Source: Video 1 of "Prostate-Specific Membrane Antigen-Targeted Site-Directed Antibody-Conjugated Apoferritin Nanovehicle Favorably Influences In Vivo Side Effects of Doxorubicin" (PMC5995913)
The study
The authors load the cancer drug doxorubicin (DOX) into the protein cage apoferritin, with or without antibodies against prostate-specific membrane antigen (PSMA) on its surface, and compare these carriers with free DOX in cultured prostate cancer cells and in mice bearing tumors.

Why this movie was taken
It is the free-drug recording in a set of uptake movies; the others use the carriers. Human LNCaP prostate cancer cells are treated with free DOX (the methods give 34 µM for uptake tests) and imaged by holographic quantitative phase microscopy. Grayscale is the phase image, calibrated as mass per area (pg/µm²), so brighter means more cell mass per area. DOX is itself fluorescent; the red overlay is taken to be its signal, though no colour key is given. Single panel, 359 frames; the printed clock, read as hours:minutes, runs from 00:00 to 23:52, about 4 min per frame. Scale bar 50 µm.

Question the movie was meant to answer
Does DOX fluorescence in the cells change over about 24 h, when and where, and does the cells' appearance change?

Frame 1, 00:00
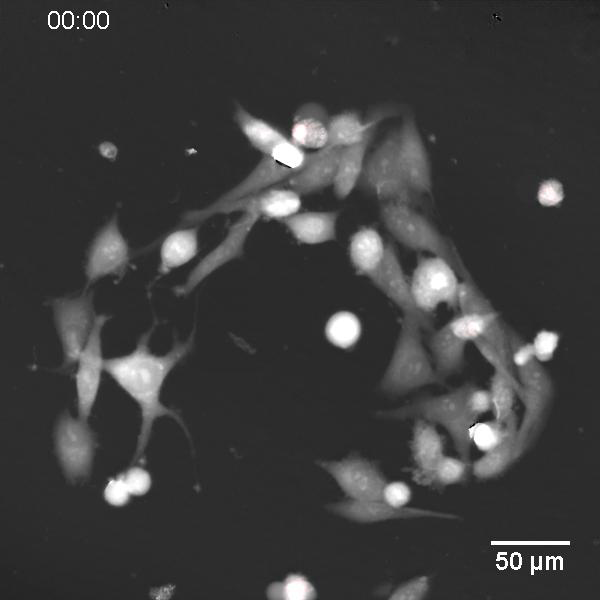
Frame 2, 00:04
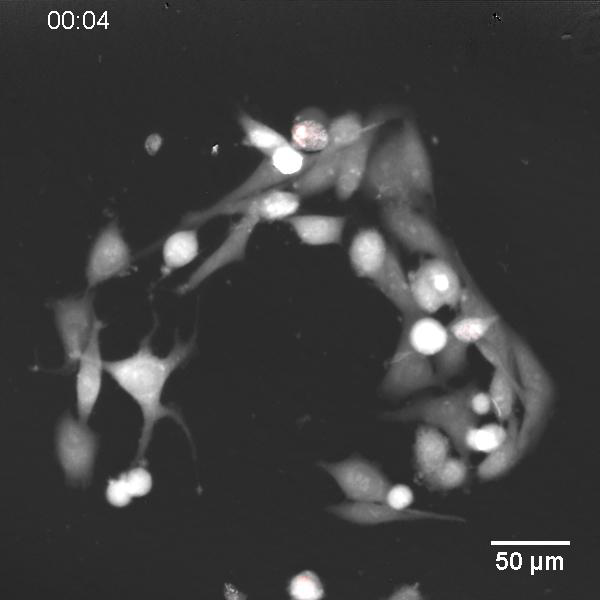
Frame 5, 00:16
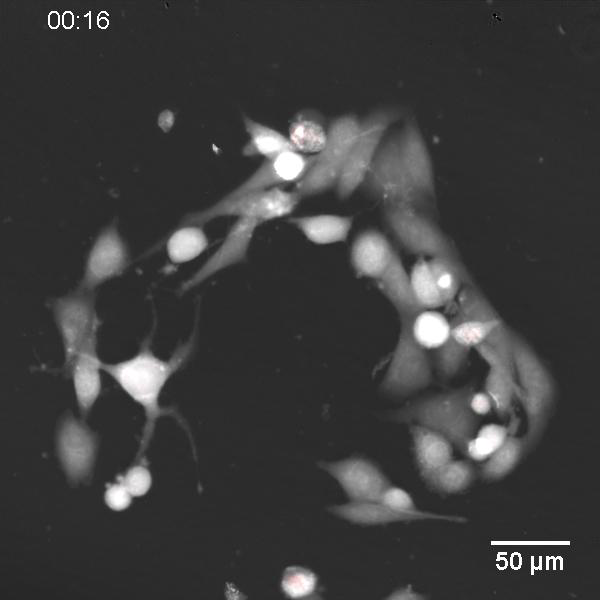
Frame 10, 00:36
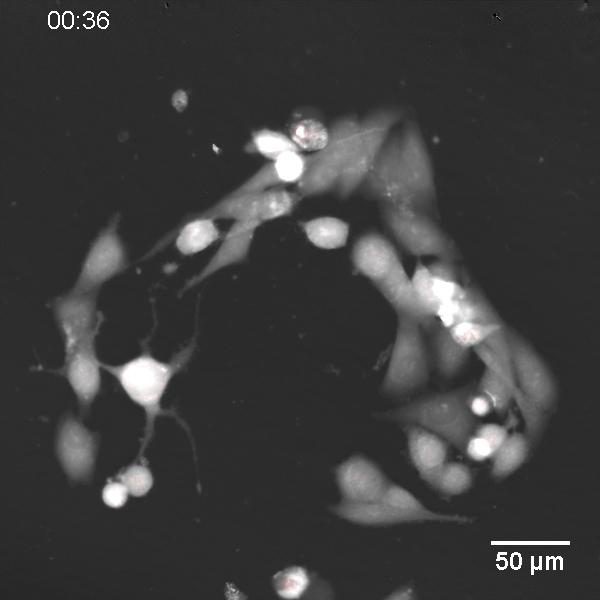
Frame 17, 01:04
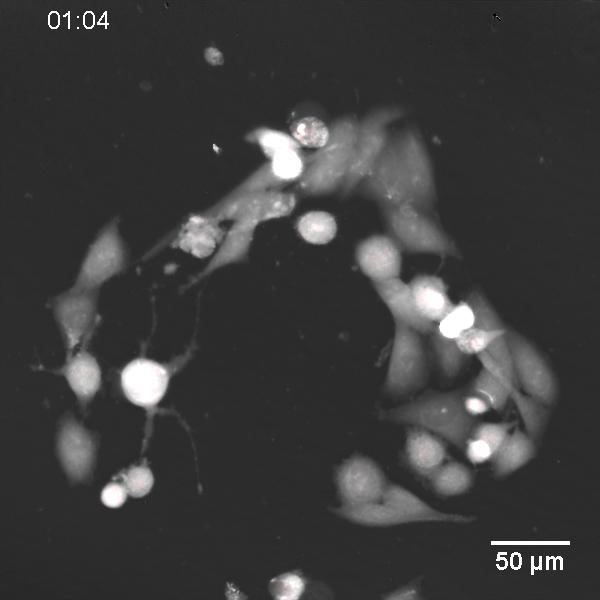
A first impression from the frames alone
A cell that looks dead at the start keeps gaining DOX signal all day. Frames: this granular cell is DOX-positive at 00:00, hardly changes place or type of shape, and shows a faint pale halo in early frames like the emptied blebs seen elsewhere later. Its signal still climbs through 04:08, 08:12 and 23:52. Inference: if its membrane was open from the start, entry across the membrane cannot be the only slow step. Slow binding, slow unquenching or drift of the imaging signal must contribute, so the late field-wide rise may not report uptake by living cells. This cell is an unplanned internal reference.

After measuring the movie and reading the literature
Dead-looking cell keeps reddening for a day
One prostate cancer cell that looks already burst when the drug recording begins keeps reddening for most of the day, so red signal in this movie need not mean uptake by living cells, but whether the cell was really open and why it reddens were not tested.

What is missing comes first: no membrane dye, no raw red frames, no fluorescence standard. The cause of what follows is therefore untested, and it rests on one cell.

At the top of the upper cluster sits a granular cell that already carries red when the movie opens. Beside it is a pale dome that loses phase signal quickly, from grey 92 to 66 in 36 minutes and to 55 by 05:28, against a background near 45. The cell's own phase drops about 8% in that time and then holds steady for the day [10]. This resembles the emptied blebs other cells make later, so the cell was probably open, or opening, in the first 40 minutes.

It does keep reddening, with a correction. Red clips in 55% of its pixels by the end [10], so I used a median that treats clipped pixels as lower bounds. The signal peaks briefly at 13.5 in frame 2, falls to 5.3 by 01:04, then climbs to 24 at 04:08, 47 at 08:12, 62 at 12:48 and 79 at 23:36 [29]. The first reader missed the fall. The proposed refuter, a plateau within the first hours, does not occur, but the rise slows from about 6 to 1 counts per hour.

Is it the camera or display? The red channel is not stable: 2 of 4 other movies have field-wide steps, and the main movie has a shared dip near 15:28 and a texture change at 17:36 [17-20,22,29]. Background is clipped at zero and cannot settle it [8]. Yet this cell is ahead of 24 of 24 others at 08:12 and 25 of 25 at 12:48 in the share of its final signal [16]. One shared gain curve cannot make that over a day. Between 4 and 13 h, however, its ratio to the field is nearly constant, and after 15 h the others gain more than it does, so neither stretch alone excludes common change [16].

Against generality: the second early-red cell followed here reddens late but does not lead the field [16,21]. In Videos 2 and 4, 4 of 4 reliably tracked early-red objects gained red, 1 of them after an early fall [20,21]; those are carrier movies, and red at time zero there suggests some starting red is autofluorescence.

The paper plots only means, and its 0 h panel shows this cell as an uncommented faint spot; its 2 h panel shows far more loading than the overlay does [25,33]. That dye signal in opened cells reflects accumulation as well as entry is published for SYTOX Green [36]. The caution is fair; 'internal reference' goes too far. Raw frames plus fixed or permeabilised cells in the same drug would decide.

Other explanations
1. Imaging or display drift, about 25% as main cause and likely as a contributor. For: 2 of 4 other movies have field-wide red steps: Video 5 reversible (cell-band mean about 1 to 13 and back, f235-262), Video 2 at f346-350 (one object 201 to 410, background 0.17 to 11.5) [17-20,22]. In the main movie the others' median dips 21.1 to 19.5 at f231-234, then reaches 28.3 at f246; this cell 56.6, 56.1, 62.0 [22]; pixel texture changes in one frame at f265 (red 0.715 to 0.859, grey 1.95 to 1.77) [29]. Against: cells differ in time course [16].
2. Cell sealed at the start and loading slowly, about 20%. For: no membrane dye; its slow multi-hour rise is what slow loading would give. Against: dome emptying, steady phase afterwards.
3. Unquenching, chemical change of DOX, or precipitation on debris, about 5% as main cause; untested.
Separate question, starting red as autofluorescence: about even. For: red objects at 00:00 in 2 carrier movies [17]; red falls from f2 to f17. Against: a third early-red object here shows no fall (7.9, 8.0, 10.4, 8.3 at f1, f2, f5, f17) [11].

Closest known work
Nearest, opened: PMC5574961 [36], SYTOX Green in opened cells. Cytosol signal plateaus quickly while nuclear signal rises through a 9-min recording; chemically permeabilised cells were followed for 180 min; the authors conclude that the kinetics reflect nuclear accumulation and not just uptake. Same principle. Left as new: only the case, one dead-looking cell in free DOX over 24 h, with no membrane marker.
Opened: PMC3445590 [38], DOX in living HeLa; intensity alone is called hard to quantify; nuclear signal at 150 min about 20 times that at 10 min. Same drug, no dead-cell reference.
Not opened: PMC3645747 (seen), DOX intensity and lifetime in MCF-7 at 2 and 24 h.

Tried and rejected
Plain mean red excess: red clips where phase is bright; replaced by a censored median and a low-phase subset [8,10,16,29]. The low-phase subset changes its pixels as cells thin, so it is also imperfect. Background red as a drift monitor: clipped at zero [8]. Common-mode correlation of detrended traces: weak (r 0.08-0.28) [16], low power. Tracking the small particle from its first position failed [21]. Video 2 tracks 'clump', 'c550' and 'c538' strayed from their starting objects and are dropped [20]. Early fall as a general feature: rejected; seen here from f2, in the bottom cell and in 1 of 4 kept objects elsewhere, not in a third early-red object here [11,20,21,29]. Duplicate frames: none [8]. Four searches for dead, fixed or permeabilised cells as a DOX reference gave no direct match [30,34,35,37].

